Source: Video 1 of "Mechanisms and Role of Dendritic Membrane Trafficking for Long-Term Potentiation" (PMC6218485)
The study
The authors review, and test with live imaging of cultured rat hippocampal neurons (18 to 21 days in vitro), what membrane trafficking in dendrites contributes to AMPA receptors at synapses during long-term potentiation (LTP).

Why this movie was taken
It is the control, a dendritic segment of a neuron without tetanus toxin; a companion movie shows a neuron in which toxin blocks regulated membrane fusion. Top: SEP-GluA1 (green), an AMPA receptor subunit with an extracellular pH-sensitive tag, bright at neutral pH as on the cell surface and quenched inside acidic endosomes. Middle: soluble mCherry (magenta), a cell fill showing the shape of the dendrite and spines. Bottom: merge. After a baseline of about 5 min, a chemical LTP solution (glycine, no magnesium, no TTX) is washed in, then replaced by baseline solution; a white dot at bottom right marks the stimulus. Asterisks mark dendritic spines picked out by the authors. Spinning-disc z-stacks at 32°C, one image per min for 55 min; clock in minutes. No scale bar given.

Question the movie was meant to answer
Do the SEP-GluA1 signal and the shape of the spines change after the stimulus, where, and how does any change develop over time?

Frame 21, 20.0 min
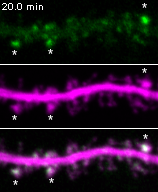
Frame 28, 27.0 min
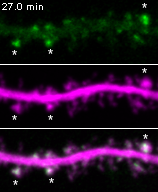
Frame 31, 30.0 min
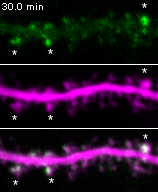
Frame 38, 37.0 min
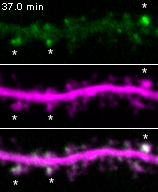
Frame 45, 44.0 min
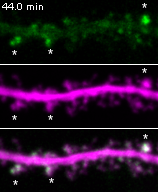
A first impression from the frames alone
A second GluA1 patch forms transiently on the shaft side of the strongly potentiated spine. Frames: the single receptor spot becomes elongated or two-lobed from about 25 min. In the close-ups at 30, 31 and 33 min a separate SEP-GluA1 focus lies at the spine-shaft junction while the head stays bright. By 34 to 37 min the signal is one compact spot again. mCherry looks slightly fuller in the shaft below the spine in several of these frames. Note 6 calls the 30 min patch more compact, but a basal component is still visible then. Knowledge: recycling endosomes, endoplasmic reticulum and exocytic or endocytic zones occur near spine bases. Inference: receptors may be delivered to, or leaving through, the base some 15 to 20 min after the stimulus, so a steady total could hide ongoing traffic. A bent neck, a short neighbouring spine under the first, or tilt would look similar.

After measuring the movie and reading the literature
Receptor patch briefly dips into spine neck
In one strengthened dendritic spine, the bright receptor patch stretched down into the spine's neck in a few frames around 31 to 35 minutes, with the spine head shifting the same way and no sign that extra receptors had arrived.

What caused this event cannot be tested here: the movie is projected, has one image a minute and no endosome or postsynaptic density marker. What follows rests on one spine in one movie.

Part of the observation is real. Green signal just below the spine neck sits at 55 +/- 6 display units for most of the movie, then reads 71, 96, 76, 103, 60 and 92 in frames 31-36, so it is clearly raised in four of six frames. A second peak is resolved in two, frames 32 and 34. The field does not drift or blur. A stricter test passes only frames 32 and 34, and single-frame excursions of comparable size occur at 7 of 20 other spots; none lasts more than one frame.

The description needs correction. The two-lobed look at 24-29 min is within the head. The separate spot at 30 min lies on the shaft and is present in most later frames. The neck signal comes and goes between 31 and 35 min.

The proposed delivery or removal is not supported. Total green stays about level, and the head dims as the neck brightens. That suggests redistribution, although balanced exchange is not excluded.

Movement is the likeliest account, at about 60%. The patch was already elongated. Sliding it 1.5-2.75 px towards the dendrite fits three of the four neck-signal frames better than adding a new spot; frame 32 slightly prefers the new spot. The magenta head top drops by about 2 px at the same time, and green and magenta positions correlate (r = 0.54, beyond all 33 time-shifted comparisons; 0.41 without the event frames). But head movement alone does not suffice: shifting the patch only as far as the fitted magenta image moved gives a poor fit in all four frames. The patch must also have tilted, slid or split within the spine. Independent sliding or splitting therefore keeps about 25%.

No sustained equivalent was found at 7 other spots here or 13 in the toxin movie. The source paper measures spine heads; its text, Figures 1-3 and Supplementary Figure 1 do not report this. The nearest work opened shows that receptor and scaffold patches grow and change shape after chemical LTP, and that surface receptors exchange through the neck. What is left as new is one brief dip in one spine, so interest is low. The original z-stack at shorter intervals, with a postsynaptic density marker, would decide between tilt and sliding.

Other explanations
Sliding or splitting of the receptor cluster into the neck, largely independent of the head (about 25%). For: green moves about twice as far as fitted mCherry; mCherry-only shift fails in 4 of 4 frames; frame 32 prefers a separate spot. Against: green and mCherry edges correlate, and 3 of 4 frames fit a shifted bar better.
Projection, or local motion during z-stack or between channels (about 8%). For: projected stacks at one per minute; single-frame excursions at 7 of 20 other spots. Against: drift <=0.2 px, other spots not elongated together. An overlapping short spine: no second mCherry spine seen at the neck, but not excludable without z.
Delivery or removal at the base, the reader's reading (about 7%). For: recycling endosome fusion in spines goes on for many minutes (Figure 1C). Against: total flat, head loses as neck gains; balanced exchange is untestable at 1 frame per min.
Noise: unlikely for frames 32, 34, 36 (z 6.4-8.3 on the neck box), although frame 36 does not pass the stricter flank test.

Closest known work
Nearest: PMC10783556 (opened): STED after chemical LTP; GluA2 clusters grow, their number rises slightly, PSD95 becomes more segmented, and PSD95 assemblies are said to change shape over minutes to hours at baseline. Same: the patch is not a fixed dot. Differs: GluA2 in fixed cells, no shift into the neck.
PMC6218485 (source, opened): same data; reports stable head accumulation, not this movement.
PMC4262254 (opened): surface GluA2-SEP is enriched at spine tips and its exchange is slowed by Septin7 at the neck. Same: receptors exchange through the neck. Differs: no transient bright neck patch in passages read.
PMC5624785 (opened): endosomes accompany synaptopodin-marked spine apparatus in or at the base of spines; makes basal trafficking plausible only.
PMC10400899 (opened): review; no match for spine neck, head or base.
Left as new: one spine's patch reaching into the neck in 4 of 6 frames without net change.

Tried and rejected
Field drift, defocus, shared elongation: absent. Noise: unlikely. Added receptor: total flat. Pure head shift: rejected as sufficient, since the mCherry-sized shift fits poorly in 4 of 4 frames. Static bar plus neck spot: worse than the shifted bar in 33, 34, 36, slightly better in 32. Compact patch merely shifted: worse in 4 of 4 neck-signal frames, though it fits frames 31 and 35. Repeat elsewhere: none sustained in 20 other spots. Searches found no direct report. My first flank test missed the target because of image-border exclusion; repeated with it included.

